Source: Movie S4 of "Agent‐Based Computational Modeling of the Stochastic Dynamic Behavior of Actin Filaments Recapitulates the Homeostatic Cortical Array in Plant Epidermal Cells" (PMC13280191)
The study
The authors build an agent-based computer model of individual actin filaments in the cortex of plant epidermal cells and compare it with live imaging of real cells.

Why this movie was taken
It is one of a set of live-cell examples showing behaviours of single filaments, used as the experimental reference for the model; it is not a simulation. It shows part of the cortical actin array of an epidermal cell in a dark-grown Arabidopsis hypocotyl expressing GFP-fABD2, a reporter that labels actin filaments and bundles (greyscale, brighter means more reporter). No treatment is mentioned. Imaging was by variable-angle epifluorescence microscopy. Single panel, one frame per second, 30 frames; the printed clock runs from 71 to 100 s. Scale bar 2 µm. A yellow arrowhead in some frames is the authors' annotation; its exact meaning is not explained for the movie. The ring-shaped structure is not identified in the paper.

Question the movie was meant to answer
Does the length of a single actin filament change over about 30 s, and if so, at which end and how fast?

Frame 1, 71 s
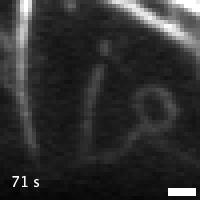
The cortex of this hypocotyl cell holds a thin actin network just beneath the plasma membrane, where bundles serve as longer-lived tracks for myosin-driven transport and single filaments turn over between them. GFP-fABD2 binds along the sides of F-actin, so brightness roughly reports how many filaments lie together, but it does not mark polarity. The two intense cables flanking this area are therefore probably bundles, while the faint, gently curved strand between them, about 6–7 µm long, is a candidate single filament.

In other work on plant cortical actin, filaments elongate at the barbed end at around 1–2 µm/s or more, and are dismantled mainly by severing along their length, attributed to ADF/cofilin, rather than by slow loss from the pointed end. The movie asks which, if either, happens here, and at which end.

At 71 s the strand has a distinct end facing the upper bundle, then a gap of under 1 µm and a short piece of F-actin roughly in line with it. That could be a recent break or an unrelated fragment; one frame cannot say. Its other end fades near a second faint strand that leads to a ring about 2.5–3 µm across, perhaps a looped filament or actin around an organelle.

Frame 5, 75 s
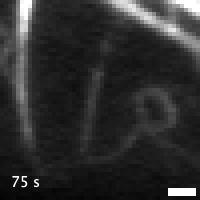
Over these 4 s the candidate filament is not elongating at its free end. Growth at 1–2 µm/s would have added 4–8 µm and crossed the gap almost at once, yet the end facing the upper bundle stays short of it. If anything, that end has drawn back by about 0.2–0.3 µm, which is at the limit of resolution and comes with some flicker, so slow subunit loss (below 0.1 µm/s) is a possibility rather than a measurement. A capped, stable end would look much the same, and polarity is still unknown.

The short piece beyond the gap stays in place and loses a third or more of its signal by 75 s, but it is still there. It is probably depolymerizing or leaving the illuminated layer, and its fading does not show that it was cut from the filament. No new break appears along the filament, which looks slightly straighter. Its lower end now stands just clear of the strand leading to the ring, suggesting two separate filaments. The ring persists, with only small changes in outline.

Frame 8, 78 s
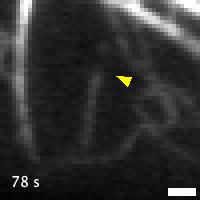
The candidate filament is still not growing, while the actin beside it is rearranging within seconds. The end facing the upper bundle has crept back perhaps another 0.3–0.4 µm in 3 s, in the same direction as before. That strengthens the case for slow subunit loss at or below 0.1 µm/s, though bending or fading of the tip could mimic it. The filament stays unbroken, and the fragment beyond the gap has faded to less than half its first signal. The arrowhead lies beside this end.

Faint, diffuse actin fills the whole gap of about 4 µm between the ring and the upper bundle within 2 s, from 76 to 78 s. It rises near both ends of the gap at nearly the same time rather than advancing as one tip, so filaments swinging or dropping into the illuminated layer fit better than barbed-end elongation of a single filament, although growth may contribute. The ring's upper-left side weakens meanwhile, so its actin may be opening out.

At 76–78 s the ring-linked strand can be followed faintly past the filament's lower end, most clearly at 78 s, toward the left-hand cable. That favours a separate filament crossing beneath the base over a continuation of the candidate filament.

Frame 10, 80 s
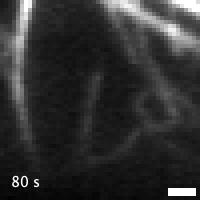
The candidate filament holds its length at the end facing the upper bundle, which stays within one pixel (about 0.3 µm) of its 78 s position. Loss at 0.1 µm/s would move it only about 0.2 µm in 2 s, so this pause neither rules out slow shortening nor adds support for it. Growth at 1–2 µm/s should have shown. The filament remains unbroken, and the fragment beyond its end is gone from 79 s. Its faint lower end again almost meets the ring-linked strand, whose stretch beyond the base, toward the left-hand cable, fades from view by 80 s.

The neighbouring actin is more active. Patchy signal between the ring and the upper bundle becomes a nearly continuous, straighter strand by 80 s, with two faint arms converging on it. Its fuller signal suggests filaments coming together side by side, perhaps zippering into a small bundle, though elongation or movement into the illuminated layer could contribute. The ring's upper-left side recovers at 79 s and dims again at 80 s, so it is flickering rather than opening for good.

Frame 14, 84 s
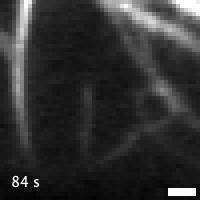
The candidate filament is now probably shortening faster at its free end, and this interval gives the clearest sign so far. The end facing the upper bundle draws back about 0.8 µm in 4 s, mostly between 81 and 83 s, while the lower end stays roughly in place. That averages about 0.2 µm/s, some three times the 0.06 µm/s fitted from 71 to 80 s. The earlier crawl and pause have therefore given way to steadier loss.

No detached piece is visible, so subunit loss or loss of very short fragments fits better than one large cut. However, the tip also swings sideways about 0.6 µm as the filament straightens, so part of it could have tilted out of the illuminated layer. If this is depolymerization, polarity remains unknown.

The ring-linked strand also straightens, and its visible end moves off the filament's lower end, supporting two separate filaments. Beside the ring, the neighbouring strand brightens locally from 82 s, consistent with continued bundling or crossing filaments, while the ring's left side dims.

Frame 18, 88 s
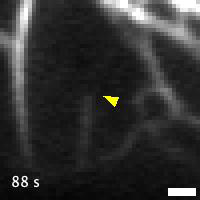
The candidate filament keeps losing ground at the end facing the upper bundle, which draws back about 1 µm in 4 s (roughly 0.25 µm/s), in uneven steps. The tip stays nearly in line this time, so the sideways tilt proposed earlier explains less, and the authors' arrowhead follows this end. No break or detached piece appears. Gradual depolymerization remains likely, but the filament is also dimmer, so part of it may be leaving the illuminated layer.

The lower end matters more now: from 87 s its faint signal reaches perhaps 0.7 µm farther from the upper bundle. If real, the filament could be sliding or treadmilling, with less net shortening than the retreating tip suggests. The ring-linked strand passes close beneath it at 85–86 s, then bends away by 88 s, so overlap may contribute.

The strand beside the ring narrows from a broad, forked band into one thin line, consistent with continued bundling. The ring's upper and left edges show again, so their earlier dimming was not lasting loss.

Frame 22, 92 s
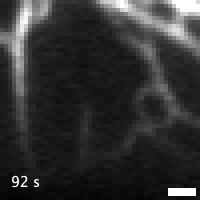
The candidate filament keeps shortening at the end facing the upper bundle, but unevenly: its tip shows little clear net movement until 91 s, then draws back by about 0.6 µm by 92 s. That averages about 0.15 µm/s here, similar to the rate since 71 s. With no visible break or detached piece, subunit loss or removal of very short fragments remains likely, although the faint tip wavers between frames and could be partly leaving the illuminated layer.

The lower end shows no further advance, so sliding or treadmilling, raised at 88 s, gains no support. The ring-linked strand reaches this end at 89–90 s, making a V, then looks fainter near it; contact or overlap could hide small length changes.

Around it, the ring persists with a clearer outline. The neighbouring strand kinks and forks near the upper bundle by 92 s, so its bundling is incomplete or reversible. From 90 s a bright arm appears beside the left-hand cable, probably a bundle moving in rather than new polymer.

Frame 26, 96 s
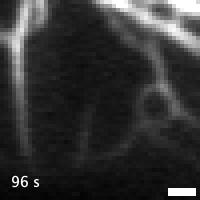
The candidate filament now gives only weak evidence of further shortening. The end facing the upper bundle seems to draw back by up to 0.6 µm between 93 and 95 s, and the arrowhead follows it, but at 96 s faint signal again reaches nearly its 92 s position, slightly to one side. The last 1–2 µm of the filament is much dimmer than the part below it. Either this stretch is tilting out of the illuminated layer, or it is being dismantled. No growth or clear break appears.

At the other end, the ring-linked strand sweeps in and joins the filament's base in a V at 94–96 s. At 93 s it seems to continue faintly past the base toward the left-hand cable, as it did at 76–78 s, which favours two crossing filaments, though the base is now hard to place.

The neighbouring strand narrows between ring and upper bundle at 93 s but is never interrupted, which argues against severing there. Its fork near the upper bundle persists through 96 s, with one faint arm running alongside the bundle and the other joining it more steeply. The filaments are therefore only partly bundled, and their junctions shift as they bend.

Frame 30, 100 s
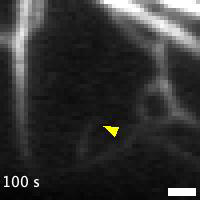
The candidate filament ends the movie still shortening at the end facing the upper bundle. Its last detectable signal draws back by just over 1 µm in 4 s, with the arrowhead beside it, although the tip flickers near background at 98–99 s. About 2–2.5 µm remains of the original 6–7 µm. Retreat of this end averages about 0.15 µm/s over the movie, and its faster rate since about 80 s, near 0.19 µm/s, has held to the end. Neither rapid growth nor a clear mid-filament break appears, so gradual end depolymerization probably dominates. Exit from the illuminated layer could exaggerate the loss, and cuts below resolution remain possible in so dim a filament. The shrinking end may be the pointed end, but its polarity was never shown.

At 97 s the ring-linked strand runs just past the filament's base, with a small gap between them, and it passes beneath the base again at 100 s, although it cannot be followed as far as the left-hand cable. The V seen earlier was therefore probably a crossing, which makes the base hard to measure.

The neighbouring strand stays continuous but meets the upper bundle more steeply, its upper part having shifted sideways by several tenths of a micrometre, so it is still reorienting. The ring persists, its left and lower edges faint.

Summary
Thin actin filaments in the cortex of this hypocotyl cell bend, cross and lose polymer over seconds, while thick bundles flanking them persist. In other work on plant cortex, filaments grow fast at barbed ends and are removed mainly by severing. Here, one candidate single filament is about 6–7 µm long at 71 s. A short piece of actin beyond its free end fades steadily and is gone by 79 s. The filament's end facing the upper bundle recedes in two phases: slowly until about 80 s, then about three times faster, in uneven steps, to the end of the movie, leaving about 2–2.5 µm. No clear mid-filament break appears, so gradual depolymerization at that end is the likeliest cause.

Beside the ring, diffuse actin fills the gap to the upper bundle at 76–78 s, becomes a nearly continuous strand by 80 s, brightens by 84 s, narrows to one line by 87 s, then forks near the bundle and ends as a steeper link. This fits filaments coming together and re-aligning, although polymerization may contribute. The ring persists while its outline varies. The strand leading from it passes beneath the filament's base at 76–78 s, so the two probably cross. A bright arm joins the left-hand cable from 90 s.

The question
The movie answers partly. The visible filament shortens at the end facing the upper bundle, losing about 4 µm in 29 s, or about 0.15 µm/s. The rate is not constant: about 0.06 µm/s from 71 to 80 s and about 0.19 µm/s from then to 100 s. The authors' arrowheads, which follow this end, give the same two rates. Growth at 1–2 µm/s is not seen at either end. The lower end shows no lasting net movement, but the crossing strand hides changes of up to about 1 µm there. Whether the shrinking end is pointed or barbed remains unknown. The filament's signal falls by more than half over the movie, which makes the final length uncertain, and cuts below resolution cannot be excluded.

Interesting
First, the two phases equal roughly 20 and 70 subunits per second. Purified actin loses only about 0.14 per second at the pointed end, whereas yeast cofilin and cyclase-associated protein together reach about 44 [PMC6876572]. Mouse CAP1 speeds loss at the barbed end to about 13 [PMC10692737], so either end would need help. ADF with CAP1 might provide it, and the speed-up near 80 s might mark their arrival; terminal micro-severing is an alternative. Confidence in shortening and the change of rate is moderate, in mechanism low. Faster imaging in *adf* and *cap1* mutants, with a polarity marker, would test this.

Second, the filament escapes visible severing. At the roughly 0.04 breaks per µm per second reported for root epidermal cells [PMC7154765], a filament of this length would be cut about five times in 29 s, yet none is clear here. It also dims as it shortens, while the ring-linked strand near the ring stays about as bright until 99 s, so general bleaching is a poor explanation. ADF decoration displacing the reporter, loss of a partner filament, or movement out of the illuminated layer remain possible; confidence is low. Dual labelling of ADF and actin would help.

Third, the ring lasts 29 s while actin attached to it rearranges. It might be a looped filament or actin held around an organelle. Its persistence is fairly certain, its identity unknown. Organelle markers and latrunculin B treatment could distinguish these.

